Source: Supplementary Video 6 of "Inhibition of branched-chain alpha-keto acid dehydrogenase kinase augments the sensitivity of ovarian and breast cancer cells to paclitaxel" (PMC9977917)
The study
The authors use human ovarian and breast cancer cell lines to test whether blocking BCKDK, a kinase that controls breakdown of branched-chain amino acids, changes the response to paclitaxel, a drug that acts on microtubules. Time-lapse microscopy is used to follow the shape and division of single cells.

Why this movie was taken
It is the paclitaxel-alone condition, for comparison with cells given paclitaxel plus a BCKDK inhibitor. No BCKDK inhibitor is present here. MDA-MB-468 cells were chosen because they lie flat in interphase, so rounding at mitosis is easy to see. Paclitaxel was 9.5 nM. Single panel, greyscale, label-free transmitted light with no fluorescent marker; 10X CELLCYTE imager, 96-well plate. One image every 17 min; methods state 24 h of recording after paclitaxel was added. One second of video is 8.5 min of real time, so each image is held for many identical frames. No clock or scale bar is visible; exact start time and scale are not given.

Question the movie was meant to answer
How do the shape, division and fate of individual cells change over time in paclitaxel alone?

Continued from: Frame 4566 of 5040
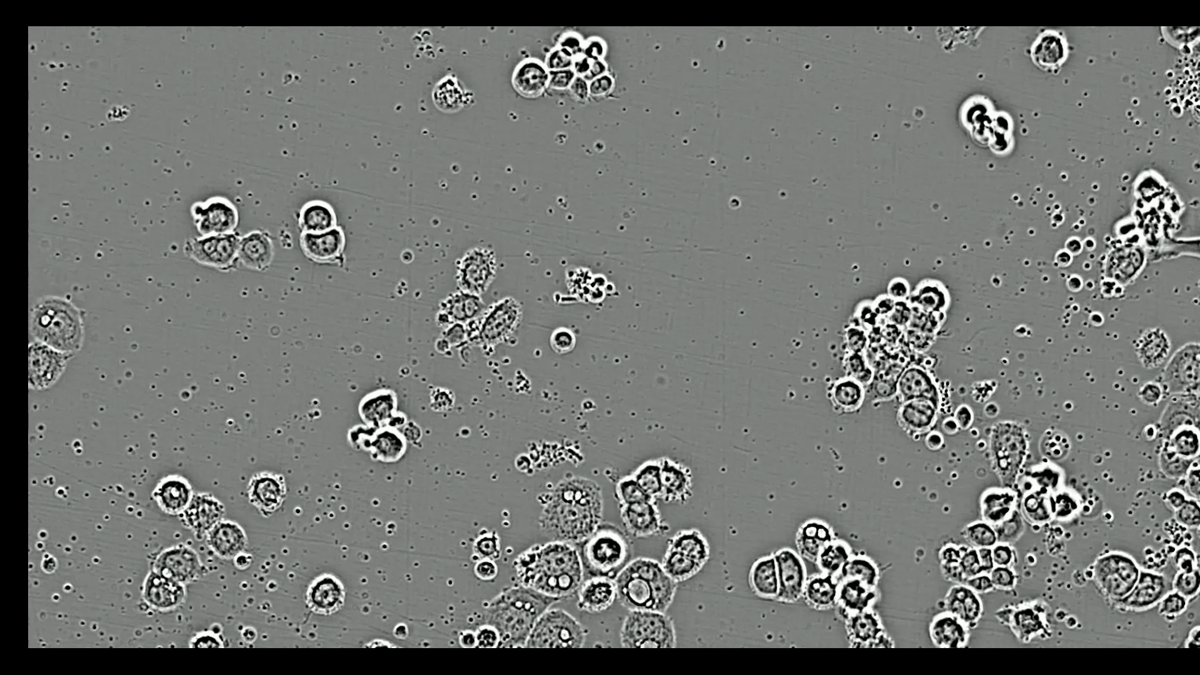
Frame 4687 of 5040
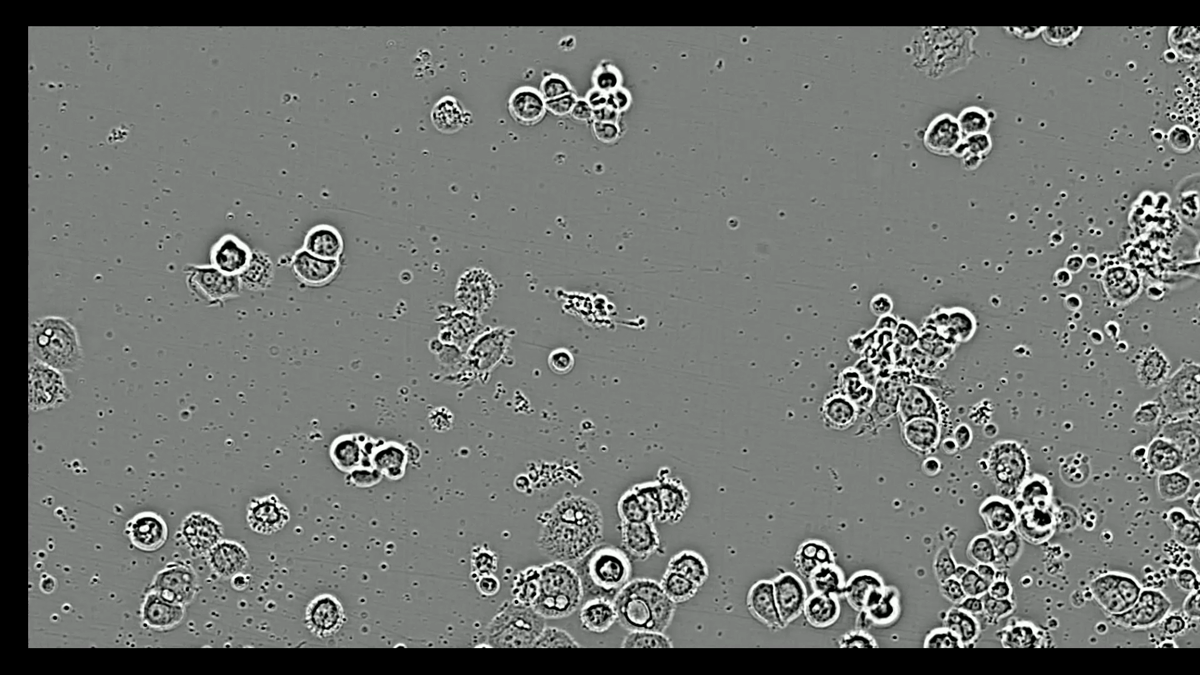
Over about 34 minutes, most of the visible change is cortical relaxation and patchy re-spreading, which shows that many lobed or rounded cells are still mechanically active. The upper-right pair, so often bunched into blebs, opens into one larger smooth body beside a few smaller ones. In the topmost cluster, two small cells now share a straight border and others separate, as attached living cells would. In the compact lower-right cluster, small round bodies lose refractility and one stretches to a point. These bodies are clearly smaller than neighbouring cells. If they are whole cells, unequal or multi-way divisions after long rounding would explain all three groups, but no DNA label shows whether each has a nucleus.

The left-hand trio's lower member spreads further while its upper partner rounds and loses its knob. At far right, a long-rounded bright cell gives way in the last interval to two adjacent, less refractile cells. Division is possible, but I saw no furrow, and flattening that reveals a hidden neighbour would look similar.

The island cell's dark band persists throughout, compatible with a delayed metaphase, although the cell is barely rounded. The granular cell below withdraws its tapered end, so that re-adhesion did not hold. The mid-field vesicle cluster merely stretches out, as expected of remains.

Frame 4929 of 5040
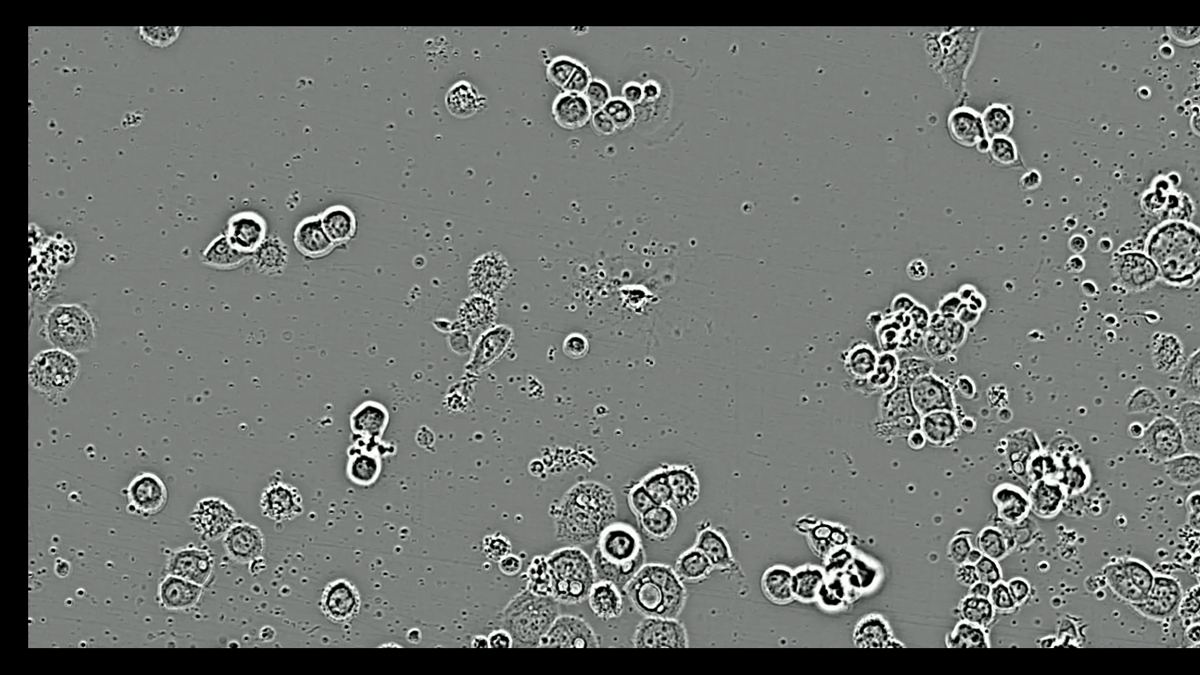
Over just over an hour, break-up and re-spreading continue side by side, and two earlier readings become clearer. The far-right swollen cell swings back intact with a smooth outline, so it had moved out of view rather than collapsed. In the island's attached pair, the lower cell loses its dark band and shows a rounded nuclear outline without rounding or dividing, so the band was probably a nuclear edge, not a metaphase plate.

The upper-right group stays relaxed as three smooth, unequal bodies, though uneven division and stabilised blebs both remain possible. In the lower-right group, one cell flattens while its neighbours contract into a refractile lobed mass. The island's upper-right sphere also blebs into small bodies, probably apoptotic.

In the topmost mid-field cluster, a broad, faint sheet appears within one interval, from rapid spreading or membrane rupture. The mid-field remnant disperses around a dense core, favouring late lysis. I see no clear cytokinesis.

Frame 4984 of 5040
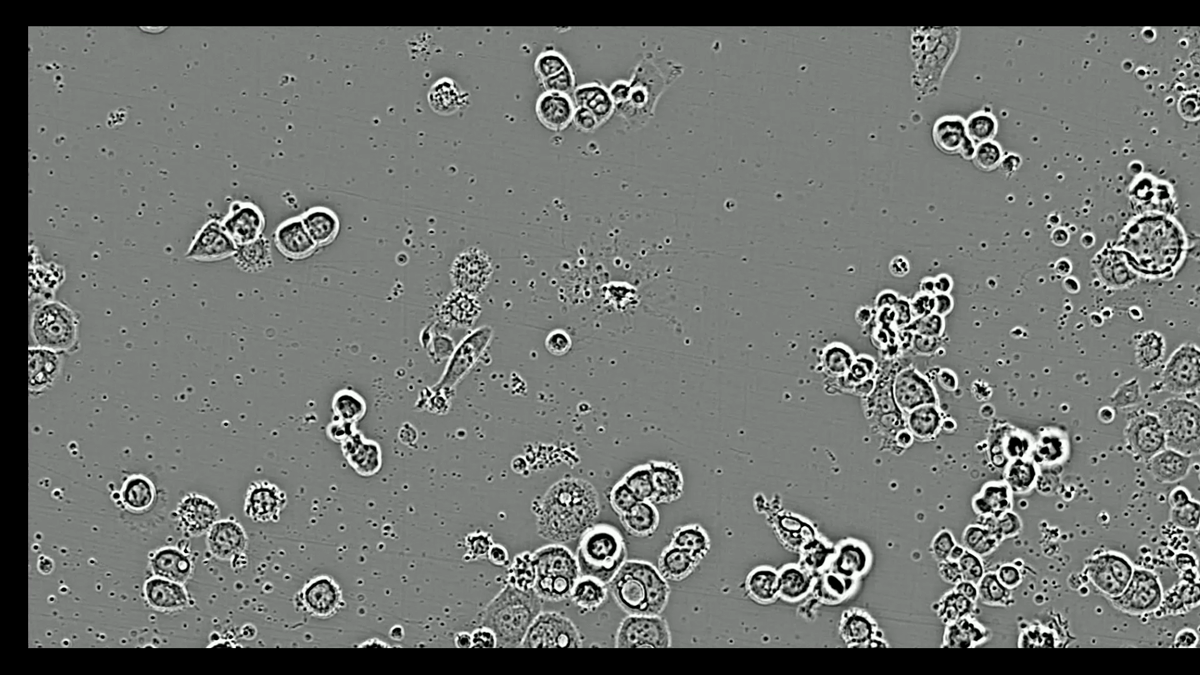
Over a single imaging interval of about 17 minutes, paclitaxel-treated cells again remodel in opposite directions. The lower-right mass opens into separate rounded cells, and its flattened neighbour stretches out a process, so that mass was probably a tight, contracted cluster rather than terminal break-up. The mid-field spindle-shaped cell lengthens, and the angular cell in the upper-left-centre group spreads to a point, both signs of working adhesions.

The faint sheet in the topmost cluster narrows and gains a sharper, angular margin. This favours a living cell that spread and is now partly retracting, although a collapsing ruptured membrane is not excluded.

Contraction resumes elsewhere. The largest upper-right cell loses its smooth outline, so its relaxation was temporary. A round cell below the right-hand island becomes lobed, and bodies at the island's top separate further, consistent with apoptotic blebbing. The tapered cell in the lower-centre group rounds up, but I see no clear cytokinesis.

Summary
MDA-MB-468 cells spread in interphase and round at mitosis, when actomyosin stiffens the cortex and dynamic microtubules build the spindle. Paclitaxel damps those dynamics, and at low doses in other work cells divide on spindles that are at least briefly multipolar (PMC10602348). Spindles are unlabelled here.

At the start most cells were flat and asynchronous. By about 3 h the islands had loosened into smaller, rounder groups. The authors' early arrows mark two round pairs at upper left. The right pair repeatedly closed and opened, probably by tilting. The left pair became two full, mottled spheres without clear nucleoli from about 10 h; at about 14 h one was replaced by two smaller, unequal cells, which later spread. Two topmost cells followed a similar course, about three hours rounded and then, at about 19.5 h, a cluster of small bodies. Cells broke into vesicles at lower left from about 6 h and at centre-right from about 12.5 h. Others alternated between blebbing, smoothing and brief re-spreading to the end.

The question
The movie answers this partly. Shape change is clear: between frames 1 and 3070 many flat cells became round or lobed, and frames 3730–4984 show repeated blebbing and recovery. Fates are mixed. Break-up is convincing at frames 1321–1561, 2161–2401 and 2581–2821, and in the mid-field cell at 4501–4984, whereas other apparent deaths reversed. Mitotic delay is best supported in the left marked pair (frames 2161–2941) and the topmost lower pair (3541–4081). Unequal division is the likeliest outcome for one cell of the left pair (2941–3241) and plausible in the topmost cluster (4081–4984), but no furrow was resolved at one image per 17 min. Many other round cells could be delayed or merely poorly attached. Without DNA or death markers, slippage and the cause of death stay unknown. Any BCKDK effect needs the companion movies.

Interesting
1. Strong blebbing was not always terminal. The left-hand group, topmost cluster and upper-right pair later showed smooth, smaller bodies, some of which spread. Blebbing may accompany an abnormal, unequal mitotic exit, so scoring it as death could overcount death. I am confident of the recovery, moderately of division in the left-hand cell, and less so in the other two groups. H2B and membrane reporters at short intervals, with a caspase-3/7 reporter, would test this.

2. In the lower-centre island, a bright cell, probably the same one, stays round almost from start to finish, and from about 8 h lies within a broader cell's outline. It could be entosis, a lasting mitotic arrest, or simple overlap. My confidence is low. Confocal imaging of mixed membrane-labelled cells plus a DNA marker would separate these.

3. The large flat centre-right cell became vesicles within one 17-minute interval near 12.5 h, soon after its rounded neighbour became lobed; the rounded pair below followed within an hour. The authors' "lysis" example, with the inhibitor added, shows a similar break-up of a flat cell. The cell had itself rounded and re-flattened at about 5–7 h, so death may follow an abnormal mitosis, arise in interphase, or be promoted by the neighbour. The break-up is fairly certain; its cause is not. FUCCI and H2B tracking from before drug addition, with untreated controls, would tell.

